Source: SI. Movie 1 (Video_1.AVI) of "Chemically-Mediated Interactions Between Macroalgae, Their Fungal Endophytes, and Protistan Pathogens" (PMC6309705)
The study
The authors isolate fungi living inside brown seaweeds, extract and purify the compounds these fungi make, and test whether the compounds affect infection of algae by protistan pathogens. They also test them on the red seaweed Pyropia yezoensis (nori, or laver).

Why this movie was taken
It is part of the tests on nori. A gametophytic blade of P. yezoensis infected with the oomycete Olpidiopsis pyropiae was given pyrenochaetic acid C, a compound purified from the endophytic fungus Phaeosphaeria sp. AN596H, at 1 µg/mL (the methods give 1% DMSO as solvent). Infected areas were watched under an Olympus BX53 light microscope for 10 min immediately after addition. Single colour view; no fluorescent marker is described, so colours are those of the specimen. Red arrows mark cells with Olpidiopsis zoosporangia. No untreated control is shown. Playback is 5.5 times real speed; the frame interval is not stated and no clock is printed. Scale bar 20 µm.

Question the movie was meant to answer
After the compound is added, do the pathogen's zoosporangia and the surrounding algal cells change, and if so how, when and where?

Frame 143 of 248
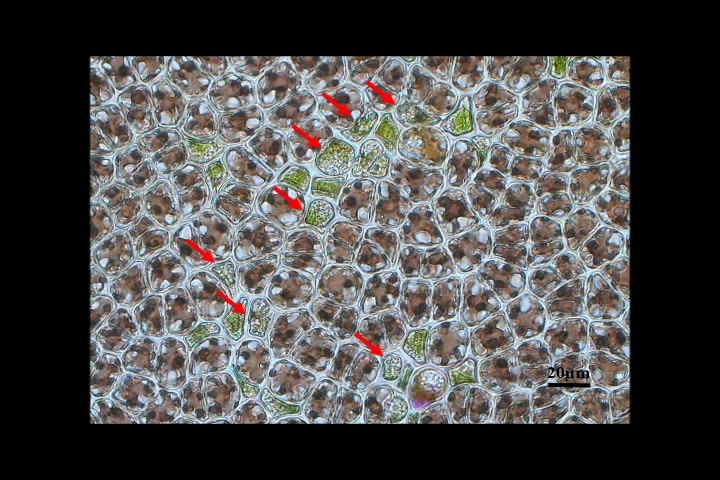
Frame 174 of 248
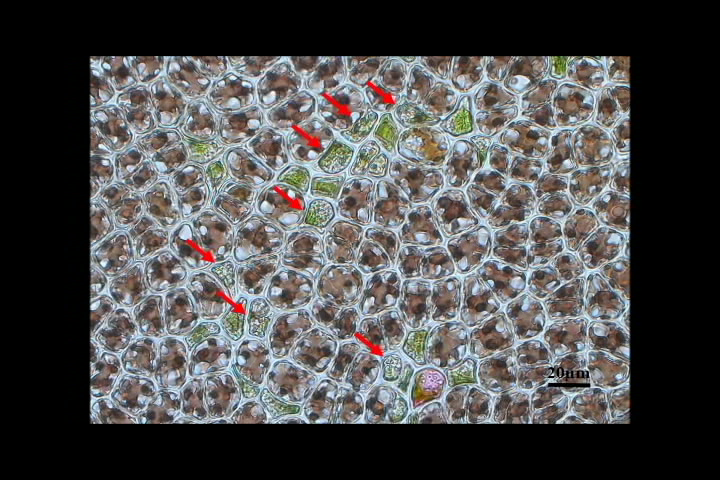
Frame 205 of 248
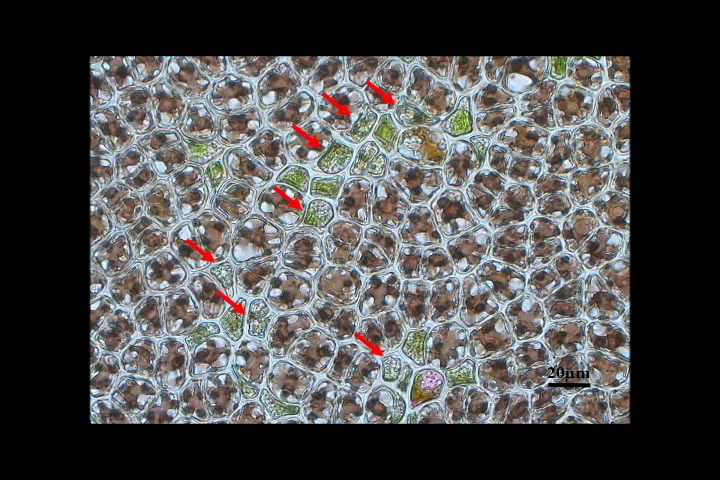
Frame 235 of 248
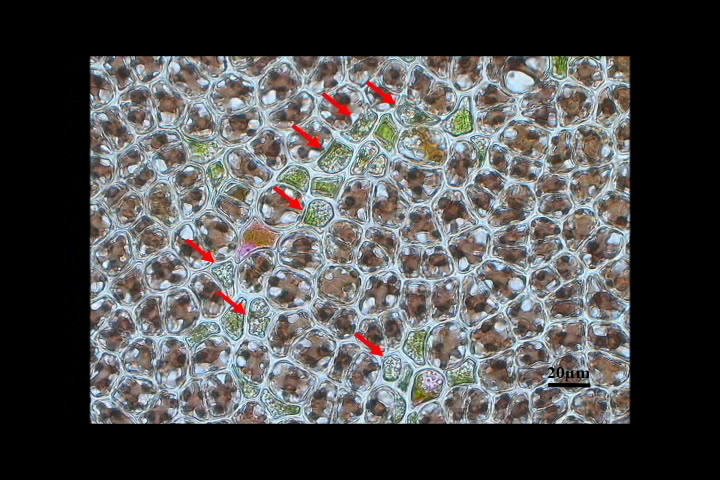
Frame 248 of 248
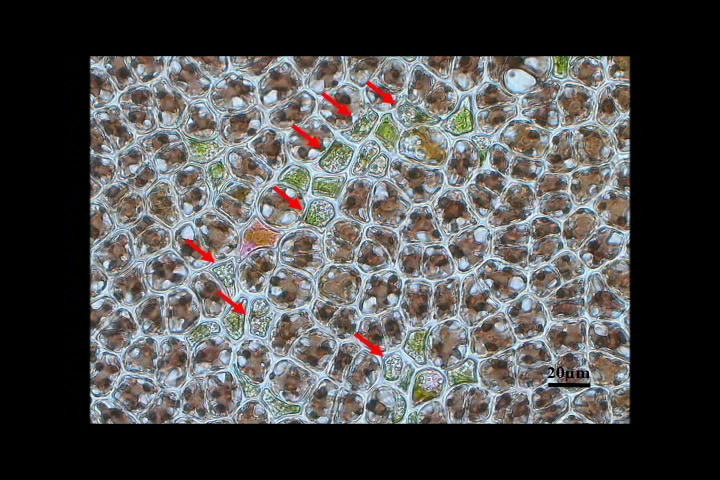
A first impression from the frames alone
A parasite body abruptly takes on host phycoerythrin colour just as the surrounding pool empties, yet does not collapse. The body is pale at frame 156 and tinted by 163; the notes place the change at about 158-159, when the pool at the cell edge disappears. It then keeps its rounded shape while the tint slowly fades. Phycoerythrin is known to be a large water-soluble protein complex. Inference: the host's own pigment acted as an accidental viability dye and reports a large breach of the parasite membrane. Persistence of shape would mean that loss of the permeability barrier and shrinkage are separable, so shrinkage alone may undercount dead sporangia.

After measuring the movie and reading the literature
Parasite suddenly stained by its dying host's pigment
In one dying seaweed cell, a pale parasite-like body stays unstained beside leaked pink host pigment for about 60 movie frames, then turns pink throughout within two frames and stays round while the colour fades, as if its outer barrier had failed; a second body beside such a pool did not do this.

The limits come first. This is one body in one movie. The tests that would prove pigment entry (optical sections, an impermeant dye, pigment fluorescence, a solvent control) cannot be run here. Of two granular bodies with a pink pool in their cell, one became tinted. The other, arrowed, stayed yellow-green while its pool washed out by about frame 10, then collapsed. As its pool had gone before collapse, it neither supports nor refutes the idea.

The target cell, beside the lowest arrowed sporangium, holds a round, pale, granular body and the host's brown plastid. From about frame 90 a violet-pink pool gathers in its lower corner, probably water-soluble phycobilin: an apparently uninfected cell bursting at 232-233 gives a similar pool.

For 62 frames (95-156) the body stays pale beside a strong pool. Its magenta index then goes from 0.03 at frame 157 to 0.08 at 158 and 0.18 at 159, against noise of 0.01; neighbours do not change. Colour is stored in coarse blocks, so brightness was checked separately. It falls from 178 to 166 in the same frames, and this darkening ends at the body's outline. There is no splice or drift. The added absorption is mainly green, and the tint halves by about frame 228.

Two measurements go against the first reading. The corner pool did not empty into the body: it was mostly lost before the body changed, and the body's gain roughly matches a loss from host material beside it. And nothing structural happens at the tint: the granules jolted at 149-150, then were stable. The outline stays round, with small edge shifts, but constant volume is not shown.

The likeliest account, about 0.58, is that the host broke first and the parasite's boundary failed about eight frames later, admitting host pigment. The main rival, about 0.24, is pigment lying above or below the body. A host vacuole is less likely: the body is granular, and vacuoles in the bursting cell vanished rather than stained. Whether the compound caused this, whether the body is parasite, and whether shrinkage undercounts dead sporangia are untested.

The source paper reports only collapse of sporangia and no detectable seaweed change; its viewed activity figures concern Ectocarpus. Natural pigments as exclusion dyes are established for Euglena. What remains new is a host's own pigment apparently doing this to an intracellular parasite, once. Ten searches of open papers found no earlier report.

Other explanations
1) Pigment moved above or below the body when the host contracted at 150-157 (about 0.24). SEEN against: luma step stops at the body outline, two-frame onset without texture change, long persistence. For: one focal plane, contraction just before; a layer under a body touching the wall could share its outline. Not excluded.
2) The body is a host vacuole, or the breached membrane is a host-derived one around the parasite (about 0.12). For: host vacuoles here are pale and swell. Against: they lack granules, and on lysis at 232-233 they vanished rather than stained (n = 1).
3) Focus, codec or refraction (about 0.03). Against: luma steps with chroma, zero shift, flat controls.
4) Colour change of the body's own contents (about 0.03). Against: roughly matching loss next to it, a rough sum.

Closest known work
Nearest, opened: PMC6451837: natural food pigments (Monascus, anthocyanin) as dye-exclusion stains for Euglena gracilis. Same: a natural pigment marks membrane-compromised cells in bright field. Left as new: the pigment is the host's own, released in place, and the stained cell is apparently an intracellular oomycete; one case.
PMC5114239 (opened): macrotetrolides make free oomycete zoospores granulate and burst. Same: rapid compound-induced lysis. Differs: no pigment entry, no host cell.
PMC5824807 (opened): ordered rupture of nested membranes in Plasmodium gametocyte egress. Differs: natural egress; no pigment uptake by the parasite in passages read.
PMC6928737 (opened): Pythium red rot of Pyropia; no pigment entry in passages returned.
PMC7334208 (search only): natural pigments for Paramecium. PMC8587297 (search only): P. yezoensis R-phycoerythrin absorbs at 497, 536, 565 nm.
PMC6309705: source (opened in part).

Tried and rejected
Splice at the transition: none. Drift: shift 0. Codec-only step: rejected by luma in time and space. Moving tint front: none resolved. Second tinted body by whole-field search: none; the second pool-bearing body stayed unstained. Shape change at the tint: none; texture break at 149-150. Area by brightness: confounded. Real time per frame unknown, so no rates.

